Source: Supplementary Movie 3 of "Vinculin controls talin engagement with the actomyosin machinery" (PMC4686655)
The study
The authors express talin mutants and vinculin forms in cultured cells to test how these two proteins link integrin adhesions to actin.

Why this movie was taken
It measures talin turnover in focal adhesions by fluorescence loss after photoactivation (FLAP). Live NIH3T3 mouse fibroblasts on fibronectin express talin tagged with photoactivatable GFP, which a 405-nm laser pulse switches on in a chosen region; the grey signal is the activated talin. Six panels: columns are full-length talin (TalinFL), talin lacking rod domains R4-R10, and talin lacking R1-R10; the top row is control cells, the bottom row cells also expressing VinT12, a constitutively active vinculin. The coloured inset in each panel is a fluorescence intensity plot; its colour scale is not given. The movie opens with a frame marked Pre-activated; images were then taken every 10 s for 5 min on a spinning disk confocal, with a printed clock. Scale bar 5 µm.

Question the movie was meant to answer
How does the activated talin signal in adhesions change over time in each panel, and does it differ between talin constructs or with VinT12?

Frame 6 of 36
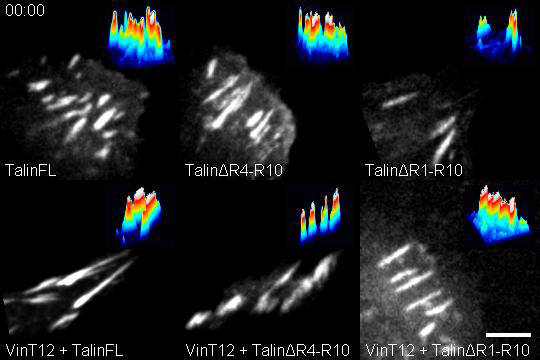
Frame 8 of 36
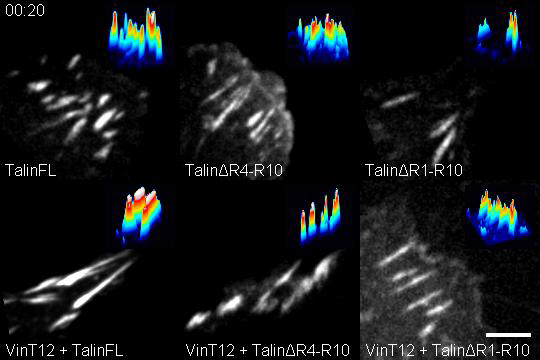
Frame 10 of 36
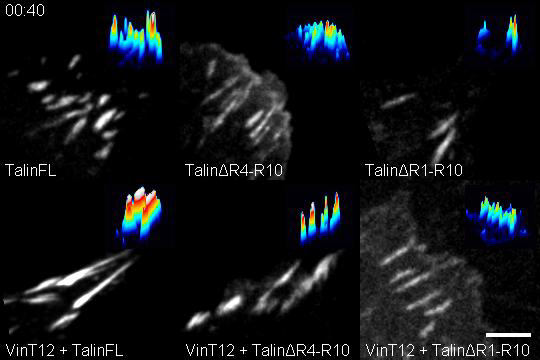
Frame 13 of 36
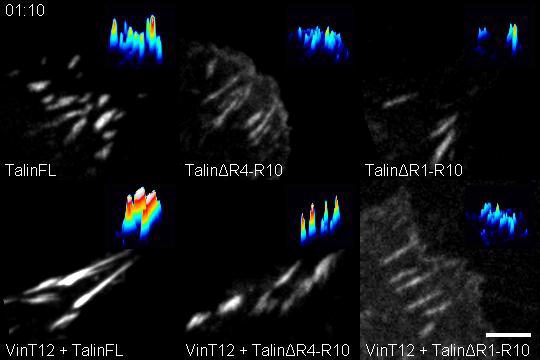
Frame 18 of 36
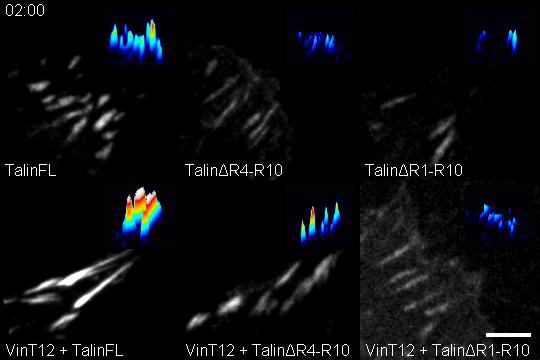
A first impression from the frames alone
The larger rod deletion is held in adhesions longer than the smaller one. Seen: in controls, TalinΔR4-R10 is near half by about 00:40 to 00:50 and almost gone at 05:00, while TalinΔR1-R10 tracks TalinFL for the first minute and still keeps just under a fifth at the end. A count of vinculin or actin sites predicts the opposite order. Inference: R1-R3 without the central rod may be a liability. It could stay folded because the shortened rod carries too little tension, or it could get in the way of the head and C-terminal actin-binding region; removing it would then leave a compact linker that grips better. From other work, R3 is the least stable bundle and binds RIAM when folded, so a folded R1-R3 could also draw this construct into a more mobile RIAM-linked pool at the edge. One cell each, and only a few adhesions in the TalinΔR1-R10 cell.

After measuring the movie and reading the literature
Two shortened talins look different, but are not
In this movie one shortened form of talin, a protein that ties adhesions to the cell skeleton, seems to leave adhesions faster than an even shorter form, but that is one cell of each, and the authors' pooled measurements in the same cell type show the two leaving at the same rate.

The one test that would settle the cause of the gap, raw images of these two cells, cannot be run. The test that settles the biological claim, pooled data, exists in the paper and mostly goes against it.

What is seen is one cell per construct. In 5 adhesions, talin lacking R4-R10 falls to 0.48 of its start at one minute and 0.03 at five; in 3 adhesions, talin lacking R1-R10 falls to 0.61 and 0.21. All five end below all three. The claim that ΔR1-R10 follows full-length talin in the first minute is loose (0.61 against 0.72).

The same comparison is pooled in Figure 2 for NIH3T3: the curves coincide, with half-times of about 76 s for ΔR4-R10 and 69 s for ΔR1-R10; FRAP gives about 24 s for both. This meets the finding's own refutation condition. Figure 3g repeats it in vinculin-null fibroblasts, and there the order leans the finding's way, about 62 against 69 s, with no test between the two shown. That small shift is the only support for the proposed order, and it is much smaller than the movie suggests.

Why do the cells differ? The ΔR4-R10 panel reaches the black end of the display: 81% of its adhesion pixels are at the floor in the last frame, against 3%. Raising the black level of the ΔR1-R10 pixels by 40 grey levels turns its curve into something close to the ΔR4-R10 curve. This shows that display could produce the gap, not that it did, and one free parameter can fit much. Against it, net signal, which is independent of black level until the floor is reached, keeps the same order, weakly at 30 and 60 s and more clearly at 90 s (0.42 against 0.59), and 3 of 5 adhesions stay fast with a free offset. This cell may therefore truly be quick. Single cells do vary: two ΔR1-R10 cells in this movie give 72 and 41 s, although the pooled values with and without VinT12 match.

The proposed mechanism, R1-R3 as a burden once the central rod is gone, is untested here. The known burden, R3 restraining actin binding by R4-R8, needs a region that both deletions lack. My measurement does recover the slow ΔR2R3 and the fast ABS2 mutant in companion movies.

So the pixels are broadly as described, the general claim is not supported, and the paper already holds the comparison.

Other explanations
1. R1-R3 without the central rod is a liability (the first reader's idea), about 5%. For: these two cells; vinculin-null MEF t1/2 about 69 s (ΔR1-R10) and 62 s (ΔR4-R10). Against: NIH3T3 FLAP leans the other way (69 and 76 s), FRAP equal. Mechanism (fold, steric hindrance, RIAM) is untested here.

2. This ΔR4-R10 cell really turns over faster (moving edge, diffuse pool, expression), about 40%, compatible with the main explanation. For: early net loss and 3 of 5 fast adhesions; bright ruffling lamella. Against: 2 of 5 adhesions (71, 79 s) match ΔR1-R10; one cell.

3. First-frame saturation, under 10%. It would hide early loss, and ΔR4-R10 is the more saturated (11-15% against 3% of mask pixels), so it works against the gap.

4. Bleaching or focus change in that panel, about 10%. For: near-complete loss. Against: adhesions keep their shape. No bleach control; not excluded.

5. Endogenous talin masks a real difference in pooled data, about 5%. For: deletions share adhesions with full-length talin and partly displace it. FLAP of these two deletions in talin-null cells was not found.

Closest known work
PMC4686655 (source, opened): the same constructs and assay, pooled. It already compares the two deletions in NIH3T3 (no gap) and vinculin-null MEFs (small gap in the finding's direction). Its ΔR2R3 effect is vinculin independent and works partly through ABS2 (R4-R8), which both deletions lack. Nothing is left as new.

PMC5472591 (opened in passages): R3 stability and talin FRAP, with ΔR4-12 truncations; destabilising R3 raises the mobile fraction. No comparison of these two deletions in the passages read.

PMC10733299 (opened in passages): ΔR1-R11 Xenopus talin has about 25% of the wild-type flowing fraction, and restoring R4-R8 rescues it. Not these two deletions.

PMC7305319 (abstract only, not opened): actomyosin drives RIAM off talin.

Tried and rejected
The first automatic mask included moving lamella edge in ΔR4-R10, so I re-measured with tight boxes. Late background-subtracted ΔR4-R10 values sit at the floor and cannot judge the residue. Saturation: wrong direction. Method check on companion movies: it recovers slow ΔR2R3 (0.60 and 0.48 left at 300 s, 2 of 2 panels) and fast ABS2 mutant (0.17, 1 of 1); fits there without a clear plateau were not used. My first draft said these deletions were compared only in NIH3T3 and that pooled data lean only against the finding; Fig. 3g corrects both.

